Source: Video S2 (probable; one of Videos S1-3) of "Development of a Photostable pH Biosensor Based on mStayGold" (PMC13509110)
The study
The authors engineer serapH1.0, a green fluorescent pH sensor, from the protein mStayGold, and test it in purified form and in living cells.

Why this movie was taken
It is part of the cell test of the sensor. A live human umbilical vein endothelial cell (HUVEC), 24 h after transfection, expresses serapH1.0 fused to the von Willebrand factor propeptide (VWFpp), meant to target it to Weibel-Palade bodies, secretory organelles that are acidic inside when mature. The sensor is dim at acidic pH and bright near neutral pH. Histamine (100 µM) is used as the stimulus; 10 mM NH4Cl, a weak base that raises the pH of acidic compartments, is added near the end. Single greyscale widefield fluorescence panel. Raw data were taken at 10 frames per second and averaged over 5 frames, so about 0.5 s per frame; the printed clock runs from 0 to 212 s. The scale bar length is not stated, nor is the meaning of the white square at upper left in some frames.

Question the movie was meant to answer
Does the sensor's fluorescence change during histamine stimulation and NH4Cl addition, and if so where, when and how?

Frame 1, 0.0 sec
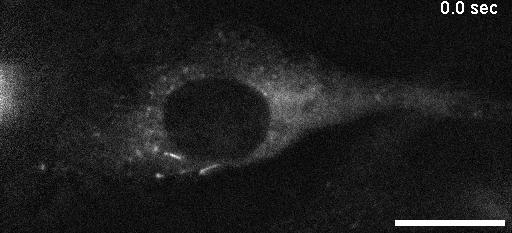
This endothelial cell stores von Willebrand factor in Weibel-Palade bodies, rod-shaped granules that bud from the Golgi. From other work, the V-ATPase acidifies their lumen to about pH 5.5 as they mature, which helps VWF and its propeptide pack into tubules. Histamine normally acts through H1 receptors, Gq and IP3 to raise cytosolic calcium, and the granules then fuse with the plasma membrane. An opening fusion pore lets protons escape, so serapH1.0 on the propeptide should brighten abruptly, then fade as cargo disperses. NH4Cl should later reveal intact acidic stores without needing fusion.

The cell now looks quiet, although one frame cannot show whether any granule is fusing. Two thin rods and a few spots beside the nucleus have the shape and place expected of Weibel-Palade bodies. Their visibility probably means dense sensor cargo with residual fluorescence, or immature, less acidic lumens; brightness alone cannot separate these. The weaker perinuclear haze, extending into the tapering process and sparing the nucleus, is probably newly made fusion protein in the near-neutral ER, blurred by widefield out-of-focus light. Most mature granules may be present but too dim to see, so the few visible rods are not a count of the store.

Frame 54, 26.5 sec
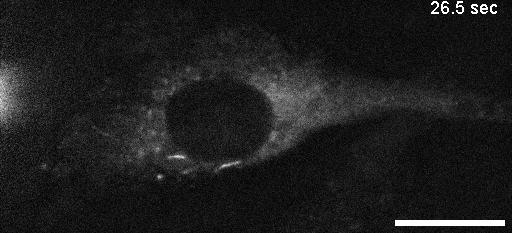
The cell is moving its Weibel-Palade bodies but has not visibly released any. The rod squeezed between nucleus and cell edge slides stepwise toward the tapering process, covering nearly its own length, while the rod beside it mainly swings to a new angle. The nucleus shifts only slightly, so whole-cell drift cannot explain this. The likely cause is intermittent microtubule transport, with kinesin pulling against tethers; the average pace is slow for a motor, which suggests pauses or drag in the tight perinuclear space.

Both rods keep their shape and roughly their brightness, without the flash and fade expected of an opening pore, so their lumens probably remain closed and their pH steady. The brief softening and dimming of spots near 13 s look like a focus shift. The steady haze gives no sign of a broad pH change. The frames do not mark histamine addition, so this may be baseline or the lag before secretion.

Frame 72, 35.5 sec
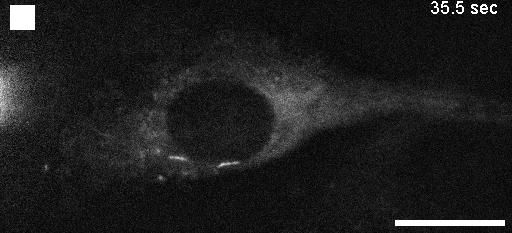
The cell has probably just met histamine but has not visibly secreted. The square appears between 28.0 and 29.5 s and stays on, so I take it as the stimulus marker, which would make the earlier frames baseline. Over the next six seconds or so, both Weibel-Palade bodies stay closed as far as the sensor can tell: neither flashes, rounds up or disappears, and no previously dark granule lights up.

This silence does not mean the cell is unresponsive. Histamine must still reach it, and calcium, which is not reported here, must rise and drive docked granules to fuse. In other HUVEC studies, the first fusions follow that calcium rise by seconds or longer.

The rod between nucleus and cell edge has stopped its earlier travel and, like its neighbour, only tilts slightly, probably because it is tethered or paused. The blur at 28.0 s affects rods and spots together and clears, which fits a focus disturbance rather than a pH change.

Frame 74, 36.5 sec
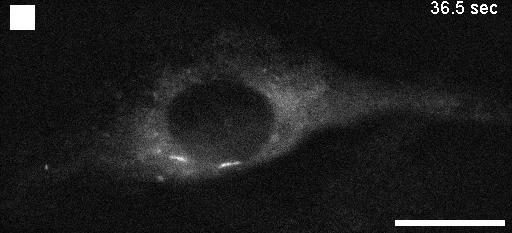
The cell has not visibly secreted yet, but its surroundings have probably just been stirred. At 36.0 s the large blurred body at the field edge is gone and the background falls; a faint glow shows near the process side of the field, and by 36.5 s a soft glow lies over the two Weibel-Palade bodies and the adjoining part of the nucleus. Newly made protein in the ER cannot appear over the nucleus that fast, and a fusing granule would first give a sharp spot. An out-of-focus body carried past by moving fluid fits better, though one frame over the nucleus cannot exclude a release out of the focal plane.

If this flow is the stimulus solution reaching the cell, which is a guess, histamine arrives some 6 s after the square, and the silence so far would need no special explanation.

The two visible rods keep their shape and place, and no dark granule lights up, so the granules remain closed as far as the sensor can tell.

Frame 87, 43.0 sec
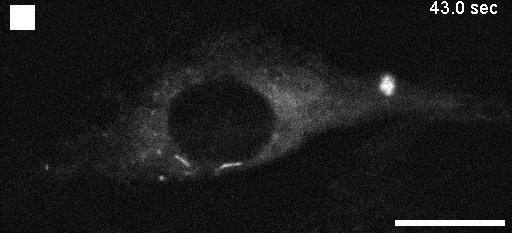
A Weibel-Palade body in the tapering process has very probably fused, giving the first convincing release 8.5 s after the square appeared. Nothing stands out there at 37.5 s, yet a small spot is present at 38.0 s and is intense by 38.5 s, as expected if a dark acidic granule opens, loses its protons and unquenches serapH1.0. Simple lumen neutralisation would not explain what follows. By 43.0 s the spot has grown into a body nearly as long as the nearby rods, spreading mostly to one side, toward and past the edge of the process. Its cargo is probably decondensing as VWF tubules loosen at neutral pH, then emerging through the pore; saturation may exaggerate its width. It has not yet faded, so much propeptide remains locally held.

The two original rods persist without flashing, so the response is selective; one of them swings by about 25 degrees over the same seconds but keeps its length.

The glow seen at 36.5 s travels past the cell edge and out of the field, confirming a drifting out-of-focus body.

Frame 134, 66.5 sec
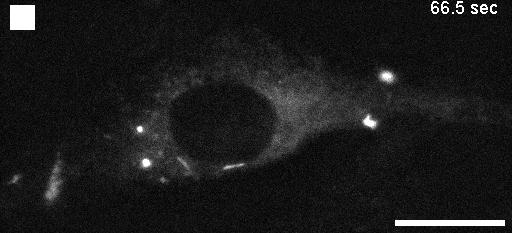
The cell has entered sustained, asynchronous exocytosis, with Weibel-Palade bodies at separate sites opening one by one. At 44.0 s a compact spot lights beside the nucleus and, in the same frame, a body at the thin end opposite the process; a fainter one farther out follows at 45.5 s. At 62.0 s another opens at the process's lower edge, and at 63.5 s a round one near the rods. These sites were dark before, except that the thin-end body opens next to, or from, a small spot visible since the start. Abrupt lighting is expected when acidic lumens neutralise through a pore. The ER haze does not brighten, which argues against a cell-wide pH change.

Cargo fates differ. The larger peripheral body lengthens to nearly twice a rod's length by 55 s, then dims; externalised VWF is probably unfurling with some propeptide attached. The first body moves clear of the process edge by about 47 s and loses roughly half its signal by 66.5 s, consistent with extruded cargo slowly dispersing. The spot beside the nucleus stays round and bright for some 20 s, probably behind a narrow pore or as a poorly dissolving core.

The original rods still do not flash, so they may be immature, already near-neutral granules.

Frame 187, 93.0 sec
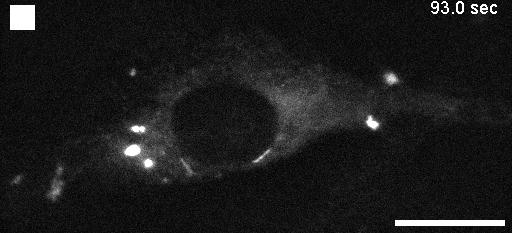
The cell is still secreting, and one Weibel-Palade body now shows the fusion sequence clearly: its lumen neutralises first, and its shape collapses afterward. A rod unseen at 70.5 s lights up at 71.0 s between the two round spots beside the nucleus, is far brighter and thicker at 71.5 s, and is a swollen oval by 72.5 s. An opening pore probably let protons out while VWF tubules still held the rod shape, then neutral pH loosened them and the granule rounded within about 1.5 s, though saturation exaggerates its width. Other work places the collapse 30-200 ms after fusion, followed by swelling (PMC4169479). This strengthens the view that the round spots are collapsed, fused granules.

A weaker spot appears farther from the nucleus from 70.0 s, and a second spot joins the upper round one at 73.5 s; both are probably fusions. No further site lights up by 93 s, so release may be slowing. The oval hardly fades, suggesting retained cargo, whereas the elongated peripheral body dims and breaks up, as dispersing cargo would.

The original rod resumes travel around the nucleus toward the process after about 76 s, moving roughly its own length without flashing, so it is probably intact and motor-driven.

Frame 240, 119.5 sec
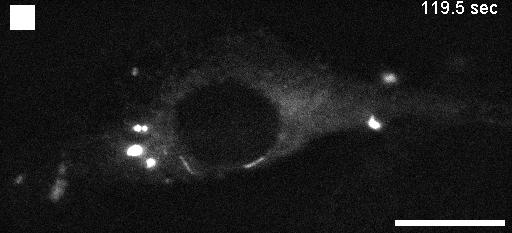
The cell has paused or nearly finished its secretory burst: no new Weibel-Palade body lights up between 93 and 119.5 s. This supports the suspected slowdown. In other HUVEC studies, histamine-evoked fusion also declines as the calcium signal wanes. Acidic granules may still remain unseen, because nothing yet resembles the broad unmasking expected from NH4Cl.

The fused granules beside the nucleus stay compact and bright, so their lumens probably remain near neutral with much propeptide still held inside. Resealing followed by strong reacidification should dim them, although saturation could hide modest losses. The granule at the process's lower edge also persists, changing only slightly in outline. The externalised body beyond the process and the frayed peripheral one change little, so their remaining cargo disperses slowly.

The original rod reverses, mainly after 110 s, sliding away from the process and flattening along the nuclear contour against the cell's slight drift. Opposing motors could explain this; without a flash, it is probably still unfused.

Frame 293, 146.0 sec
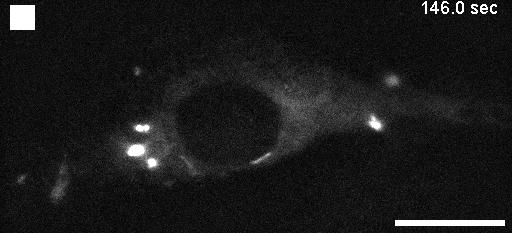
The cell remains in its post-burst lull. No new Weibel-Palade body lights up between 119.5 and 146 s, and nothing yet resembles an NH4Cl unmasking. With the stimulus square still on, this fits a waning calcium signal or a depleted release-ready pool; the movie cannot separate them.

The rod beneath the nucleus is still being carried. It slides away from the process between about 135 and 141.5 s, then travels back about its own length by 146 s, lying along the nuclear contour throughout. Reversals this size, with the nucleus nearly still, favour opposing microtubule motors. Its lack of any flash and its steady length again suggest a closed granule.

Its neighbour bends briefly near 128 s, is crisp at 143.5 s and soft again by 146 s, without rounding. The whole field blurs, sharpens and softens over the same seconds, so focus is the likeliest reason and there is little ground for a pH change.

The externalised body beyond the process dims and softens, as slowly dispersing propeptide would. The compact fused granules stay bright, so they probably remain near neutral and retain cargo.

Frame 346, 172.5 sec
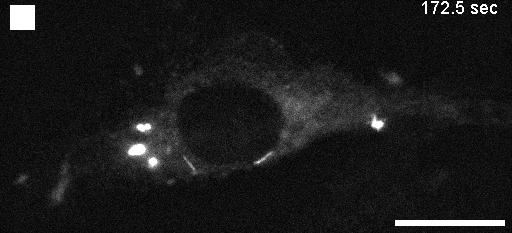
The cell stays in its lull: no new Weibel-Palade body lights up between 146 and 172.5 s, and no unmasking of acidic stores suggests NH4Cl has reached them. The compact fused granules beside the nucleus keep their brightness and place, so they still probably hold near-neutral, poorly dissolving cargo.

The fused granule at the process's lower edge keeps its short prong while its main mass gradually rounds. Its VWF is probably still relaxing or partly extruded, without much visible loss of propeptide. The externalised body beyond the process loses nearly half its remaining signal, mostly before the whole field refocuses at about 171-172 s, so the loss is probably slow dispersal rather than blur.

The rod beside the nucleus is bent at 155 s, softens again, and is thin and sharp at 172.5 s. Its return coincides with the field-wide refocusing, so its fading was mostly a focus effect and not acidification. The travelling rod has largely paused along the nuclear contour, and neither rod flashes or rounds up, so both are probably unfused.

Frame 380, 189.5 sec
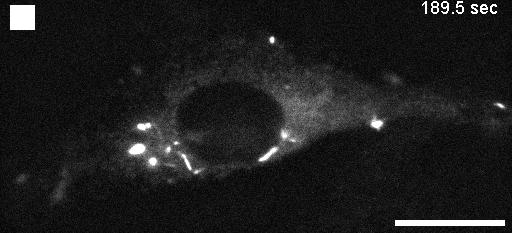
The cell's remaining acidic Weibel-Palade bodies begin to be unmasked almost together at 189.0-189.5 s, as expected when NH4Cl arrives: NH3 crosses their membranes, binds luminal protons and unquenches serapH1.0 without fusion. Both original rods, still unchanged at 188.0 s, brighten strongly while staying rods; the rod far out in the process does likewise, and hidden granules appear at both sides of the nucleus. Faint glow over the nucleus probably comes from out-of-focus granules. The ER haze also rises, by roughly a quarter, away from bright granules too. NH4Cl probably nudges this near-neutral compartment upward as well, with some added out-of-focus light. The unsaturated fused bodies, the frayed one and the one beyond the process, do not brighten, which argues against a global brightness artefact and fits cargo already at neutral pH.

This corrects my suggestion that the original rods were already near neutral: they were closed and at least partly acidic. The lull therefore did not mean an empty store, although a release-ready pool could still have been depleted.

Before this, one granule beyond the nucleus lit up at 173.0 s and stayed compact. The original rods did not brighten for another 16 s, so this was probably a late, isolated fusion.

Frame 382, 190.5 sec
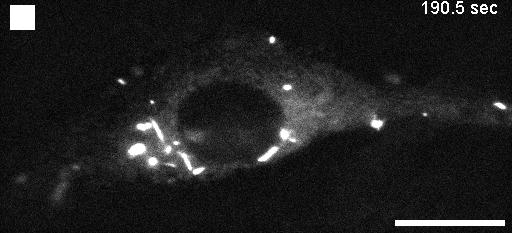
NH4Cl is still neutralising the cell's acidic stores, and within one second a further set of Weibel-Palade bodies emerges from darkness. A full-length rod beside the paired fused granules is faint at 189.5 s, clear by 190.0 s and intense by 190.5 s. Over the same second, a granule on the process side of the nucleus and a short rod near the opposite margin brighten, and small spots appear in the process and near the nucleus. Such scattered synchrony fits NH3 entry far better than fusion; rod shape alone proves little this early, since the one fused rod followed clearly took more than a second to round.

Late granules lie among early ones, so a slowly advancing front of NH4Cl is unlikely to explain the stagger. Late responders probably started more acidic or better buffered, and crossed the sensor's responsive range later. That would make the original rods comparatively less acidic, though differing sensor loads could contribute. The ER haze stays raised, but the externalised fused cargo is still unchanged, so the brightening belongs to closed compartments and not to the illumination.

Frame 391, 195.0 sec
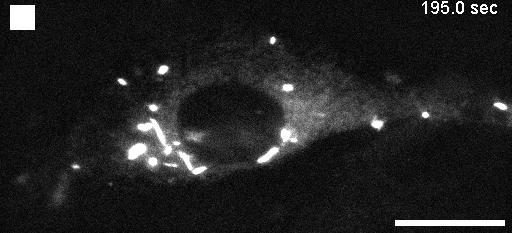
NH4Cl brings out further acidic Weibel-Palade bodies, and the unmasking then slows sharply. One granule beyond the nucleus, on the side away from the process, goes from undetectable at 190.5 s to faint at 191.0 s and intense by 192.0 s. Spots above the rod cluster, in the process and beside the frayed peripheral body brighten over the same seconds. This shared timing again favours NH3 entry, though fusion of any single compact spot cannot be excluded.

From about 193 s the bright granules change little, so their lumens have probably reached a new, less acidic steady state, though saturation could hide a further rise. A few dim ones are still climbing at 195 s, including the spot beside the frayed body, so neutralisation is not complete everywhere. The ER haze has also levelled off, at a visibly higher brightness than before NH4Cl.

The unmasked rods are still rods. The histamine-fused rod rounded within about 1.5 s, so shape now supports these granules being closed, with VWF tubules not yet visibly loosened. The frayed body does not brighten, consistent with externalised cargo already at neutral pH.

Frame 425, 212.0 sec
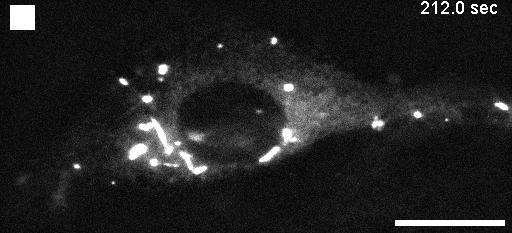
The cell holds its acidic stores near their new, less acidic steady state under NH4Cl, while a few weaker compartments still emerge. A small spot near the margin beyond the nucleus is barely visible at 198 s and clear by 206.5 s; others strengthen beside a bright granule, in the process and near the opposite edge. Their slow rise fits further neutralisation of small, lightly loaded granules or endolysosomes carrying stray sensor; focus or fusion remains possible for any one spot.

The large rods remain rods about 20 s after brightening, strengthening the case that NH4Cl unmasked closed granules. In other work, prolonged NH4Cl does round Weibel-Palade bodies (PMC4169479), so the tubules here may simply not have had time to loosen. Some granules still move: one above the rod cluster shifts outward by about half a rod length between 200.5 and 206.5 s, and one in the process creeps toward the nucleus, probably on microtubules.

The sensor thus reports two responses: scattered, asynchronous brightening after histamine, probably fusion, then near-synchronous unmasking by NH4Cl.

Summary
This endothelial cell stores von Willebrand factor in acidic Weibel-Palade bodies, whose low pH is known to keep the cargo packed and here keeps serapH1.0 dim. At first only two rods, some spots and the probable ER haze showed. The square, probably marking histamine, appeared at 29.5 s; debris swept past from 36 s. The first convincing release came at 38.0 s, when a previously dark granule in the process lit up and then swelled. Eight more followed by 73.5 s, probably as fusion pores opened and protons escaped. Some bodies stayed compact and bright, while others spread and faded. The cell then entered a lull, broken by one probable late fusion at 173.0 s. From 189.0 s, scattered granules brightened within about 3 s, as expected when NH3 enters and binds luminal protons. Unmasking largely levelled off by 193 s, though weak spots kept emerging until about 206 s. The ER haze rose as well, while externalised cargo did not. The large rods remained rods, so they were probably still closed.

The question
Yes, fluorescence changes during both treatments. After the square, individual sites brighten abruptly and asynchronously, from 38.0 to 73.5 s, in the process, at the opposite thin end and beside the nucleus; 36.5 and 119.5 s give before and after. Near the end, about fifteen granules, including the two original rods, brighten within seconds and the haze rises by about half, partly perhaps out-of-focus light (188.0 and 212.0 s). Already fused, unsaturated bodies do not, so illumination is not the cause. The paper's two sibling recordings show the same order: scattered flashes only after the square, first at about 3.5 and 17 s, then mass unmasking. The movie answers where, when and how clearly in descriptive terms, but only partly in mechanism. Addition times are not labelled, calcium and membrane fusion are not reported, bright granules saturate, and without a vehicle control histamine is not proven to have caused the fusions.

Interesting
First, fused granules differed in cargo fate: those beside the nucleus stayed compact for over 100 s, while peripheral ones spread and dimmed. Pore size or VWF packing could decide this. I am fairly sure of the difference but not its cause; dual labelling of VWF and propeptide, with external dye to probe pores, would test it.

Second, one granule lit as a rod at 71.0 s and was oval by 72.5 s, yet NH4Cl-unmasked rods kept their shape for about 20 s. Partial neutralisation may not loosen tubules this fast, or fast collapse may need an open pore; prolonged NH4Cl is known to round these granules (PMC4169479). Confidence is moderate, because only one fusion showed the sequence clearly; calibrated luminal pH and longer NH4Cl exposure would help.

Third, the two rods visible from the start apparently never fused, and one repeatedly reversed along the nucleus. They were still acidic enough to brighten in NH4Cl, but may be immature or undocked. This is tentative; Rab27a co-imaging, ratiometric pH and nocodazole could test maturity and microtubule transport.

